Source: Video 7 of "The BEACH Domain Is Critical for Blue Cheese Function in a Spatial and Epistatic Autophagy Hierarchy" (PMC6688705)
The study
The authors examine Blue cheese (Bchs), a Drosophila BEACH-domain adaptor protein related to human ALFY, and its relation to autophagy and neurodegeneration, using larval motor neurons and primary neurons cultured from third-instar larval brains.

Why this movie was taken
It is one of a live-imaging series comparing basal conditions, starvation and Huntingtin (Htt) expression. Here, neurons were transfected with Htt carrying a normal-length 15Q repeat, the comparison for expanded 128Q. Green is GFP-bchs-1, the longest Bchs isoform; red is mCherry-Atg8a, a marker of late autophagic compartments (autophagosomes). Both are driven by elav-Gal4. Single panel, single focal plane, deconvolved. The printed clock runs from 0 to 4 h; 13 frames suggest about 20 min apart, although the methods say every 10 min. Scale bar 10, presumably µm.

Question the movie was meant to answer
How are the green and red signals distributed relative to each other in living neurons, and does this change over time?

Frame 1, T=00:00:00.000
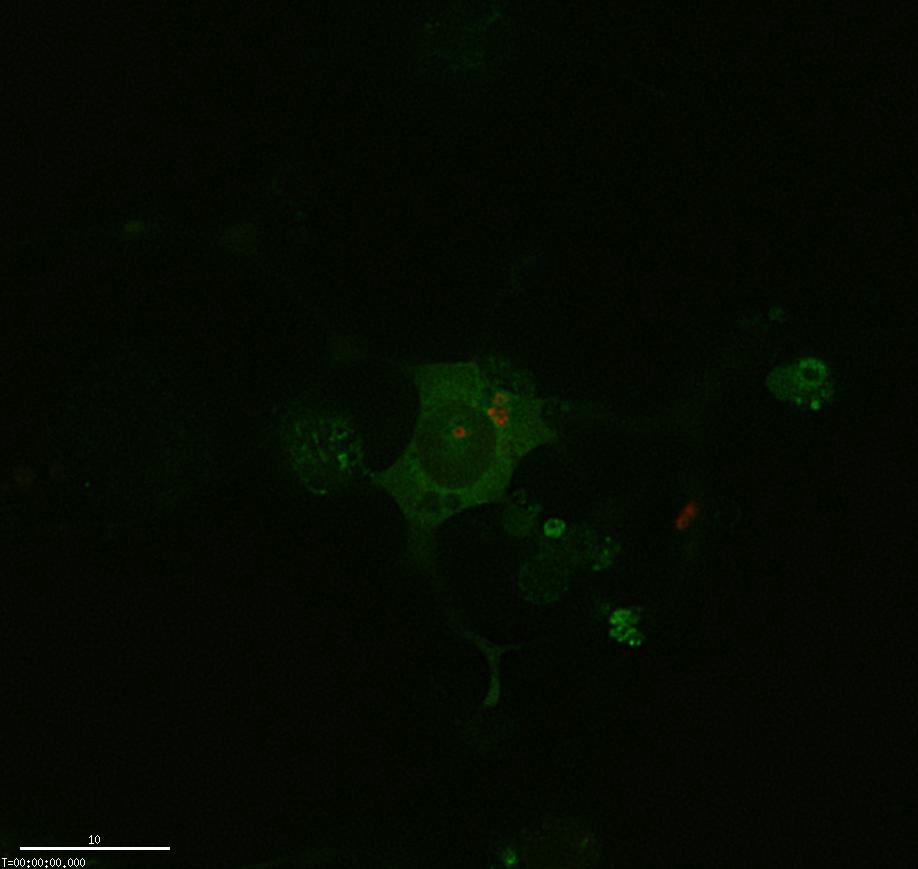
The central cell is a cultured larval neuron whose autophagy machinery is assembled but, for now, largely separate from Bchs. In autophagy, Atg8a is lipidated onto the membranes that enclose cargo, and it stays with them as they mature and fuse with lysosomes. Bchs is a very large BEACH-domain protein; its human relative ALFY scaffolds aggregated protein to that machinery (PMC4671070). Normal-length Htt 15Q should give the adaptor little aggregate to engage, so this neuron serves as the reference for 128Q. Htt itself is not labelled here.

GFP-Bchs fills the cytoplasm of the angular soma almost evenly and leaves several vacuoles unfilled. The round nucleus carries about two-thirds of the cytoplasmic signal, so Bchs may not be excluded from it, though out-of-focus light could contribute; human ALFY is described as a nuclear protein that moves to the cytoplasm when aggregates form (PMC4805177). mCherry-Atg8a is concentrated in a tight cluster of sub-micrometre bodies, some ring-like, beside the nucleus, probably autophagosomes or autolysosomes, with no obvious Bchs enrichment on them. Another Atg8a body lies within the nuclear outline, inside a faint Bchs patch; one focal plane cannot tell a cytoplasmic pocket from an intranuclear body. A third, elongated Atg8a group lies outside the soma, probably in a neurite. Nearby rounded profiles carry Bchs-channel rings and granules without clear Atg8a; they may be other cells, fragments or autofluorescent material. The test is whether Bchs gathers on Atg8a compartments over 4 h.

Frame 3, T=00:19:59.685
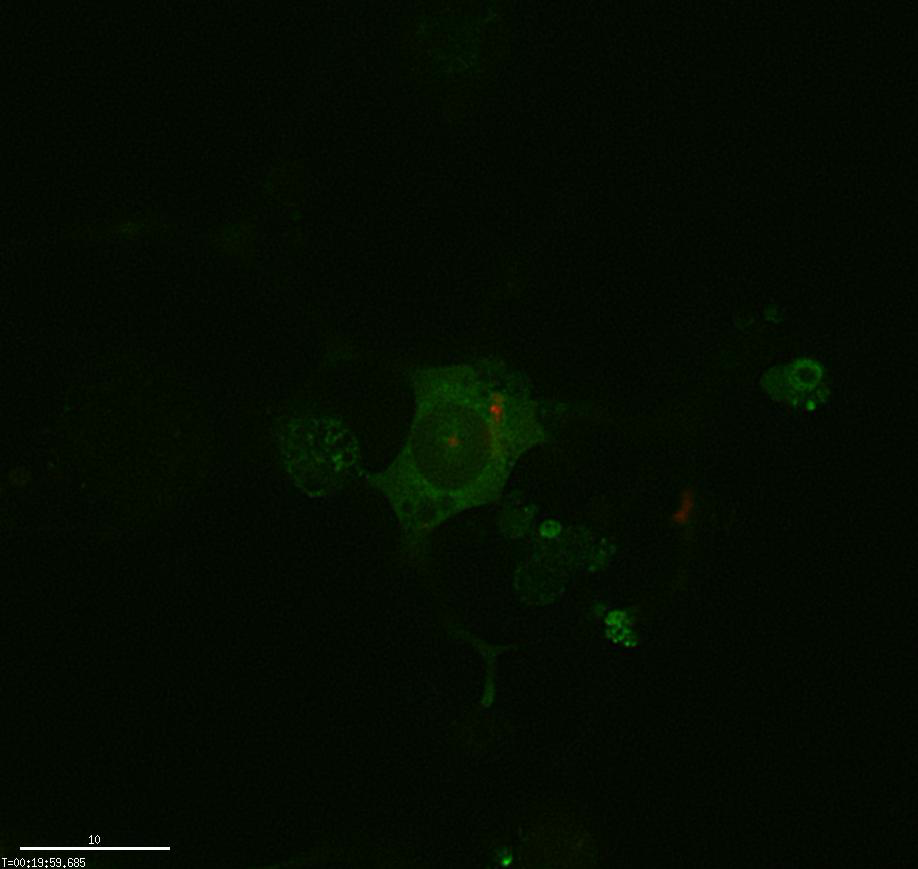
The neuron is reshuffling its Atg8a compartments while most Bchs stays in the cytosol, so there is still no sign of lasting recruitment. The perinuclear cluster, several ring-like bodies at the start, now shows one bright body with weaker Atg8a signal trailing along the nuclear edge. The rings fit Atg8a on the limiting membranes of autophagosomes or autolysosomes. Their regrouping within 20 minutes could reflect short motor-driven movements or fusion, but bodies leaving the focal plane would look the same, so I would not call this turnover. At 0:10 a small Bchs-channel spot sat on the centre of the brightest Atg8a body and was gone by 0:20; colour blur in the recording can create such a spot on a bright body, so I would not call it recruitment.

The Atg8a body within the nuclear outline has moved about half a micrometre toward the middle of the nucleus and lost nearly half its signal without becoming smaller, which fits a mobile body shifting partly out of the focal plane. Away from the soma, the elongated Atg8a group has bent and blurred, probably as neighbouring compartments rearrange inside a faint neurite. The Bchs-free vacuoles persist, and Bchs shows no stable accumulation on any Atg8a body, as expected if 15Q Htt gives little aggregate to engage.

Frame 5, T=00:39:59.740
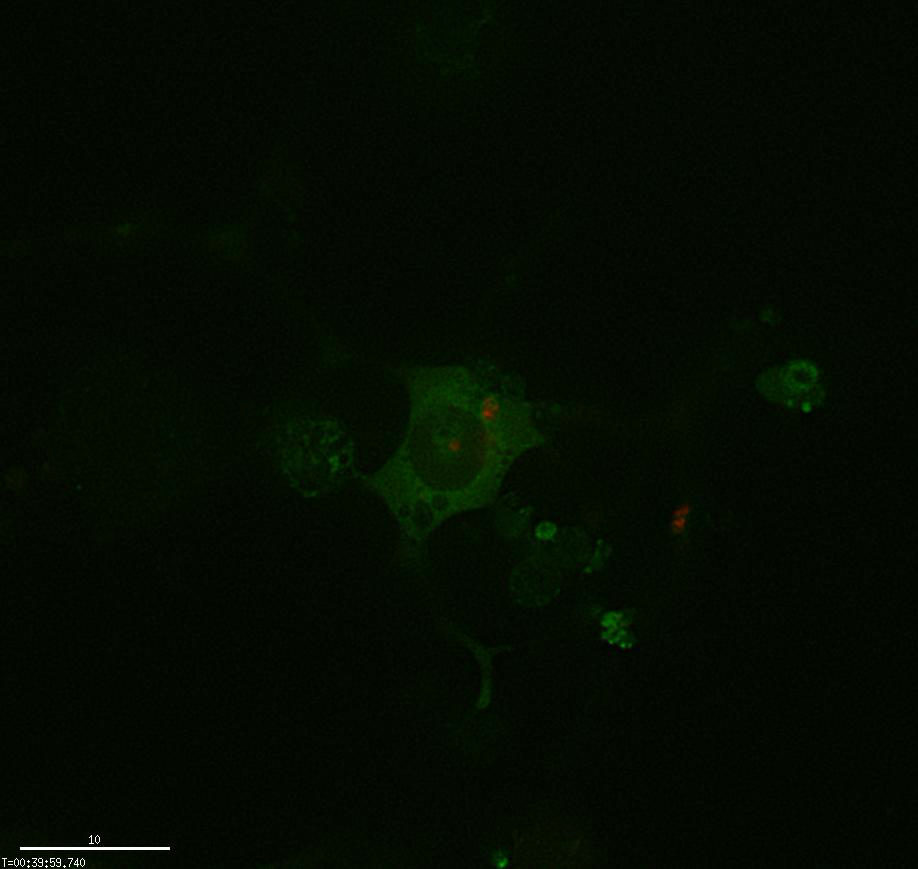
The neuron keeps its Atg8a compartments near the nucleus and keeps remodelling them, still without drawing Bchs out of the cytosol. Beside the nucleus, the bright Atg8a body has broadened into a rounded, uneven, partly ring-like profile roughly a micrometre across. Atg8a on the membrane of an autophagosome or autolysosome, or several small compartments packed together, would look like this. Because ring-like structure has reappeared, the earlier loss of rings was probably movement or a change of focal plane rather than clearance.

The Atg8a body within the nuclear outline persists but keeps wandering, a further 0.4 micrometre in these 20 minutes and about 0.7 micrometre from where it began. Such short, undirected steps suit a body confined to a small space more than a vesicle being carried past. A faint Bchs patch lies beside it rather than clearly on it, so this is proximity at most. Outside the soma, the elongated Atg8a group now resolves into a few closely spaced puncta, probably separate compartments in a neurite. The vacuoles at the lower end of the soma remain free of both markers, so they are unlikely to be Atg8a-rich autophagosomes.

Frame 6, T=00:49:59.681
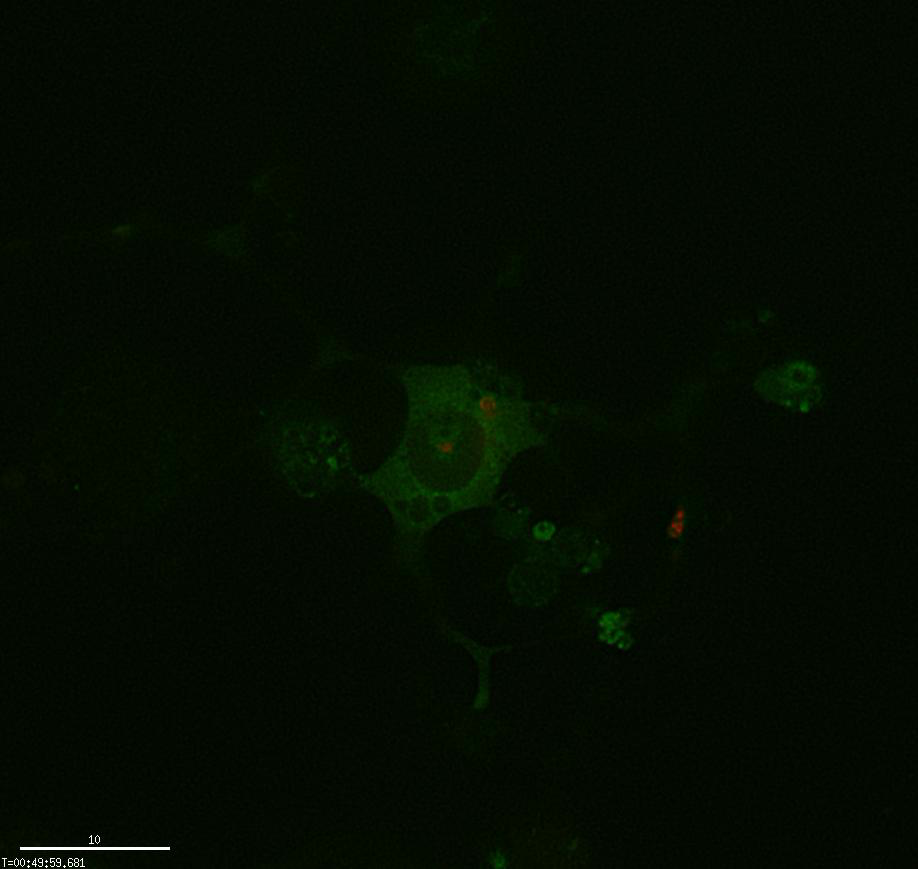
The neuron's perinuclear Atg8a compartment has resolved, within ten minutes, from an uneven profile into a smoother single ring just over a micrometre across, still beside the nucleus. That favours Atg8a on the limiting membrane of one large autophagosome or autolysosome over a pack of small ones, though a slightly different optical section through the same body could also produce it. Its weaker signal therefore need not mean degradation.

The Atg8a body within the nuclear outline has elongated and shifted another 0.4 micrometre, back across the nucleus. A faint Bchs patch still borders it, closely enough that partial overlap is possible, but there is no clear accumulation. In the presumed neurite, the Atg8a group is again a compact wedge of small ring-like units, suggesting clustered vesicles jostling locally rather than travelling far. The Bchs-channel signal over this wedge is higher than in the faint process around it; cytosolic Bchs filling a swelling, some Bchs on the vesicles, or colour blur from the sharp Atg8a signal could each explain that. In the soma Bchs remains cytosolic and the vacuoles persist, so recruitment is still not established.

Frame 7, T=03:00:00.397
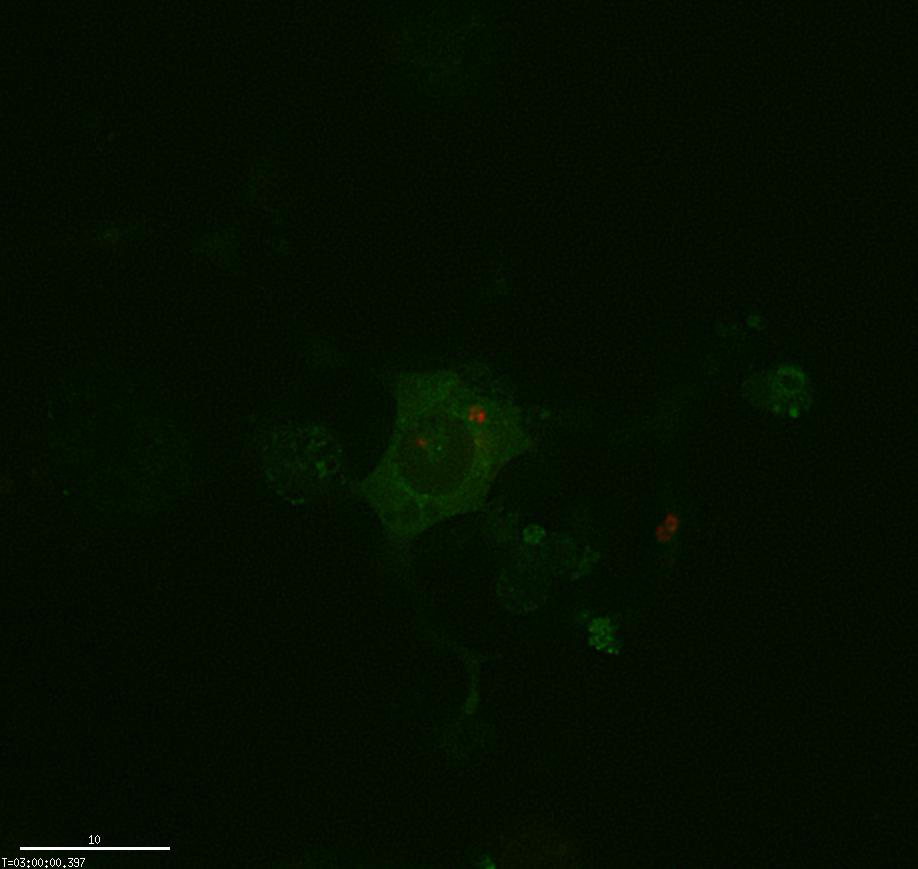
After two hours and ten minutes with no recorded frames, the neuron still holds Bchs in its cytosol, and its Atg8a compartments persist without visibly acquiring it. The diffuse Bchs signal is about a quarter weaker. Nearby profiles outside the neuron have dimmed at least as much, so bleaching or another imaging change explains this better than loss of Bchs from this cell. The perinuclear Atg8a ring is now a tight group of two or three bright puncta at the same site, so my earlier preference for one large compartment looks less secure. A cluster that packs and unpacks, or uneven Atg8a on one membrane, fits too.

Allowing for a small drift of the whole field, the Atg8a body within the nuclear outline has moved about 1.2 micrometres toward the nuclear edge. A Bchs speck now stands out nearer the centre, also about 1.2 micrometres from it, so their earlier proximity was probably not stable binding. The presumed neurite's Atg8a wedge has become two rounded lobes, perhaps through regrouping or fusion. The soma's lower vacuoles have nearly faded from view; shrinkage or a focal shift could explain that.

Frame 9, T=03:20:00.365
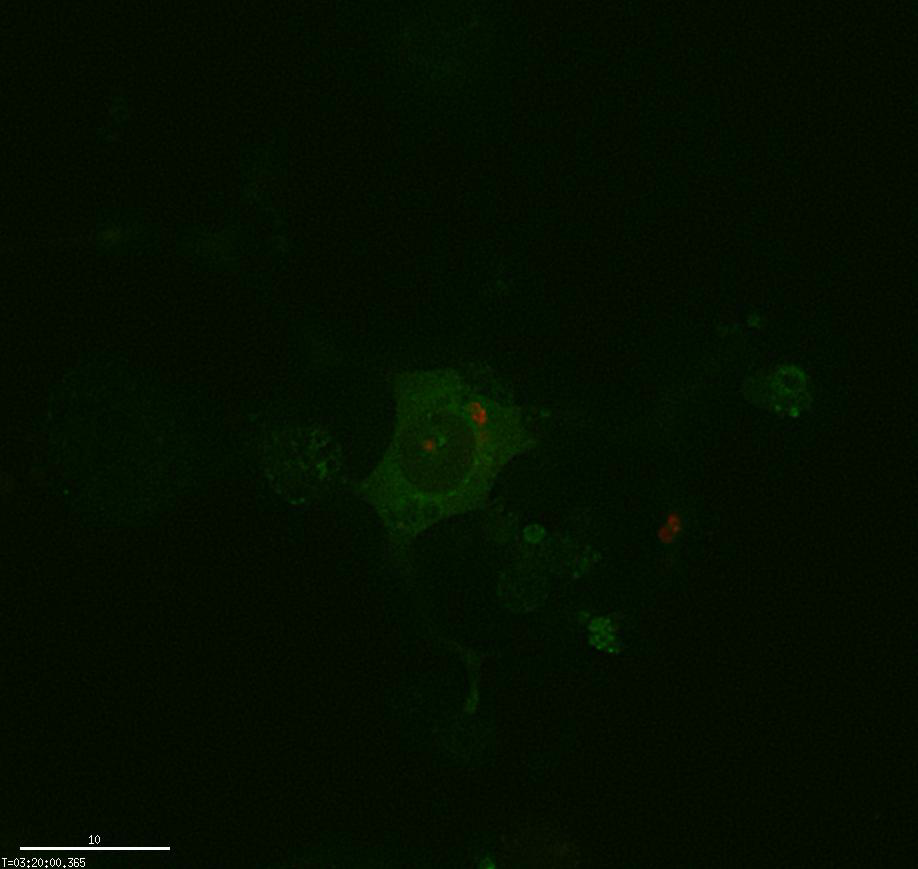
The neuron still keeps most of its Bchs in the cytosol, but the Atg8a body within the nuclear outline has moved about half a micrometre back toward a small Bchs structure, now more like an open ring. Their centres are still about a micrometre apart, side by side without clear overlap. The Bchs structure stays in the same central part of the nuclear outline; a shared cytoplasmic pocket, two separate intranuclear bodies or chance could all keep them near each other.

The perinuclear Atg8a cluster has stretched into an uneven, partly hollow profile along the nuclear edge, again fitting clustered compartments or one membrane seen at a different level. At 3:10 a sharp Bchs punctum, the brightest in the soma so far, lay within about 0.4 micrometre of the middle of the weaker trailing Atg8a signal, close enough to overlap it. It is gone now, so any contact was brief; a vesicle crossing the focal plane or a detector artefact could explain it. Fainter Bchs puncta now lie farther along the nuclear edge. The lower vacuoles are distinct again, so their earlier fading was probably focal rather than shrinkage.

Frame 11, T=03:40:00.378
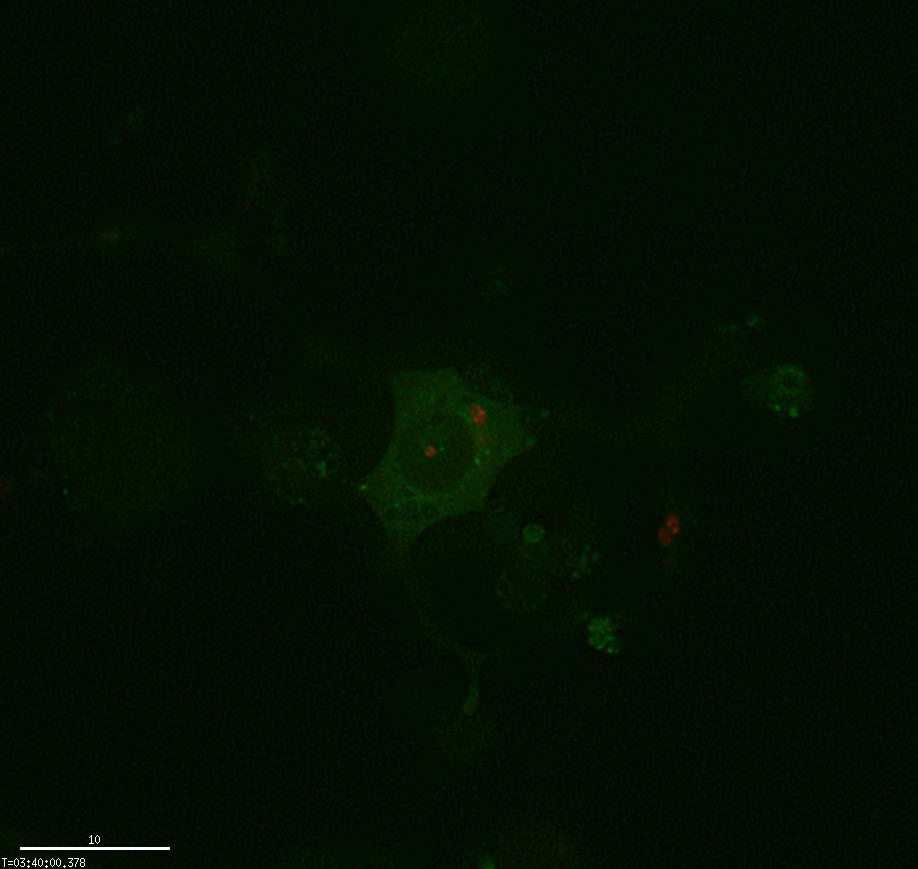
The neuron still holds most of its Bchs in the cytosol, but a few small Bchs puncta now stand out along the nuclear edge, just beyond the weak trailing Atg8a signal and without clear overlap with it. They lie about 1.5 micrometres along the edge from the 3:10 punctum; a fainter one occupied nearly the same spot at 3:20 but was not evident at 3:30. Bchs-bearing vesicles passing along the nucleus, local Bchs assembly or structures entering the focal plane would all look like this, and other puncta elsewhere in the soma came and went within ten minutes.

Within the nuclear outline, the Bchs open ring has reduced to a faint speck while its Atg8a neighbour has become compact and sharper. Their centres separated to nearly 1.2 micrometres at 3:30 and are now about 0.8 micrometre apart, mostly because the Atg8a body swings while the Bchs speck shifts less. That independent movement argues against Bchs coating or being firmly tied to this compartment. The perinuclear Atg8a cluster has repacked from a stretched profile into a rounded group of puncta, and the neurite's two lobes persist, so these compartments rearrange locally without visible clearance.

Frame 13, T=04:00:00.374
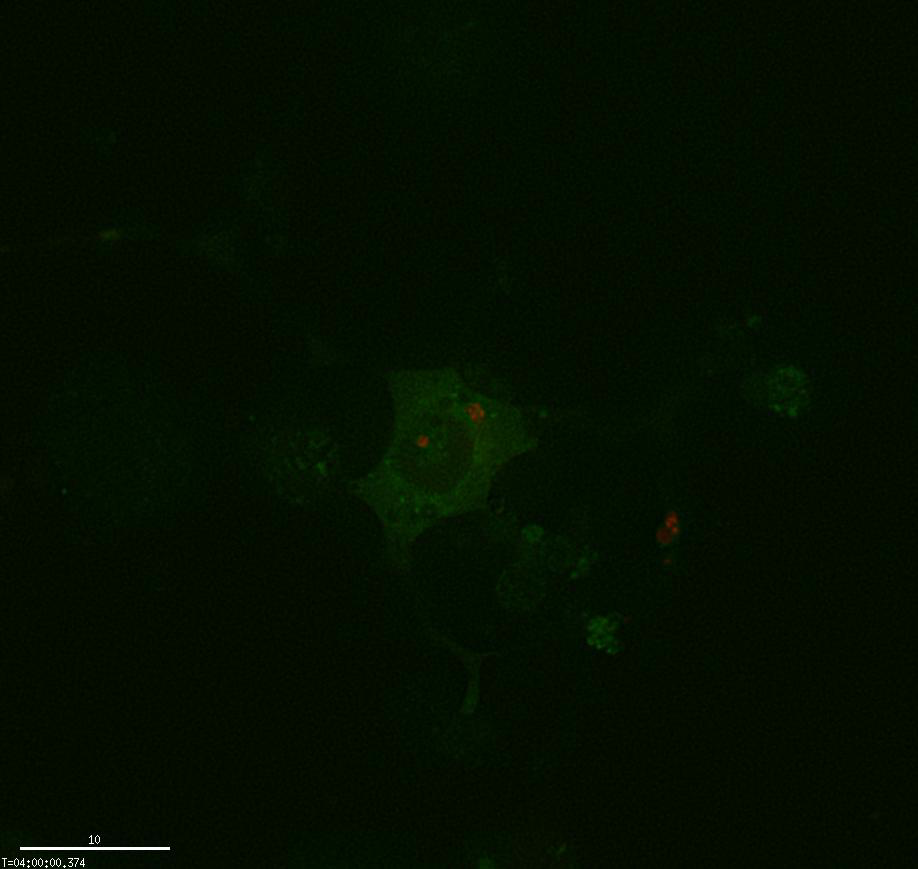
The neuron ends the four hours with most Bchs still cytosolic and no lasting build-up on its Atg8a compartments. The Bchs puncta along the nuclear edge were gone within ten minutes, and the trailing Atg8a signal beside them has weakened. Other small Bchs puncta, fainter than the brightest ones of the past hour, now appear near the perinuclear Atg8a cluster and low in the soma around the vacuoles, but do not clearly overlap Atg8a. Mobile Bchs-bearing vesicles could explain this; a small focal shift could too, since one of the lower vacuoles has also become less distinct.

The Atg8a body within the nuclear outline has swung about 0.8 micrometre toward the nuclear edge, away from the faint central Bchs specks, which again argues against tight binding. The perinuclear cluster and the neurite's two lobes persist, and a small Atg8a punctum beside the lobes has sharpened from an earlier dim smear. The compartments rearrange locally, but this movie cannot measure autophagic flux.

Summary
Atg8a marks autophagic membranes, and Bchs is a large adaptor that could link cargo to them. With normal-length Htt 15Q, this neuron kept most of its Bchs in the cytosol across four hours, with no frames between 0:50 and 3:00, while its Atg8a compartments rearranged locally. At 0:00 Bchs filled the soma almost evenly, was about a third weaker over the nucleus and was absent from several vacuoles, while Atg8a sat in a perinuclear cluster, in one body within the nuclear outline and in a presumed neurite. The perinuclear cluster condensed by 0:20, looked like a single ring at 0:50, and was a group of puncta again at 3:00. Packing of several compartments, or different optical levels through one, could explain this. The neurite group became two lobes by 3:00 and kept them to 4:00. The Atg8a body within the nuclear outline wandered throughout, by up to about 0.7 micrometre in ten minutes and 1.2 micrometres across the gap. The brightest small Bchs puncta appeared at 3:10, 3:30 and 3:40, each lost or much fainter ten minutes later. The diffuse Bchs signal fell by about a quarter between 0:50 and 3:00, alongside profiles outside the neuron, so probably through bleaching or another imaging change.

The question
The movie answers this partly. Bchs and Atg8a were mostly separate: Bchs was diffuse in the cytosol, Atg8a was confined to a few bodies, and no lasting Bchs enrichment was established on them (0:00, 0:40, 3:00, 4:00). The relationship changed only locally and briefly. A Bchs-channel spot sat on one Atg8a body at 0:10, where colour blur in the recording is a likely explanation, and a sharp Bchs punctum lay close enough to overlap the weak trailing Atg8a signal at 3:10. Within the nuclear outline, the Atg8a body moved nearer to and farther from Bchs specks, which shifted less, so the two do not appear bound together. One focal plane, ten-minute sampling, the gap of more than two hours and colour blur over bright bodies could hide contacts, and diffuse Bchs could hide weak binding. One neuron, with unlabelled Htt and no 128Q comparison here, cannot show whether repeat length matters.

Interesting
First, Atg8a and small Bchs structures persist within the nuclear outline. They could occupy a cytoplasmic pocket, lie above or below the nucleus, or be truly intranuclear. The last is plausible because human ALFY is described as a nuclear protein that moves out when aggregates form (PMC4805177), and Atg8a interacts with nuclear proteins in Drosophila (PMC7262597). I am confident that they recur, but not of their location; z-stacks with a nuclear-envelope marker would settle it.

Second, the brightest Bchs puncta come late, between 3:10 and 3:40, in the soma and along the nuclear edge. They could be Bchs-bearing vesicles, as human ALFY is found on early endosomes (PMC8919339), small assemblies or a stress response to imaging. Confidence that they report a biological change is low: puncta above a fixed brightness did not rise steadily in number, dimming of the diffuse pool makes weak ones easier to see, and focus shifts. Faster volumetric imaging with endosomal and lysosomal markers, plus reduced-light and GFP-only controls, would help.

Third, the presumed neurite's Atg8a group is at the same site before and after the gap and through to 4:00, although in other neurons axonal autophagosomes often travel toward the soma (PMC11455771). It could be a stalled or docked cluster, or lie in a neighbouring cell. The Bchs-channel signal over it is modestly higher than in the process around it, which could be cytosol in a swelling, Bchs on the vesicles or colour blur. I am fairly sure that it persists, but not of its host; a membrane label, a lysosomal marker and faster imaging would test this.

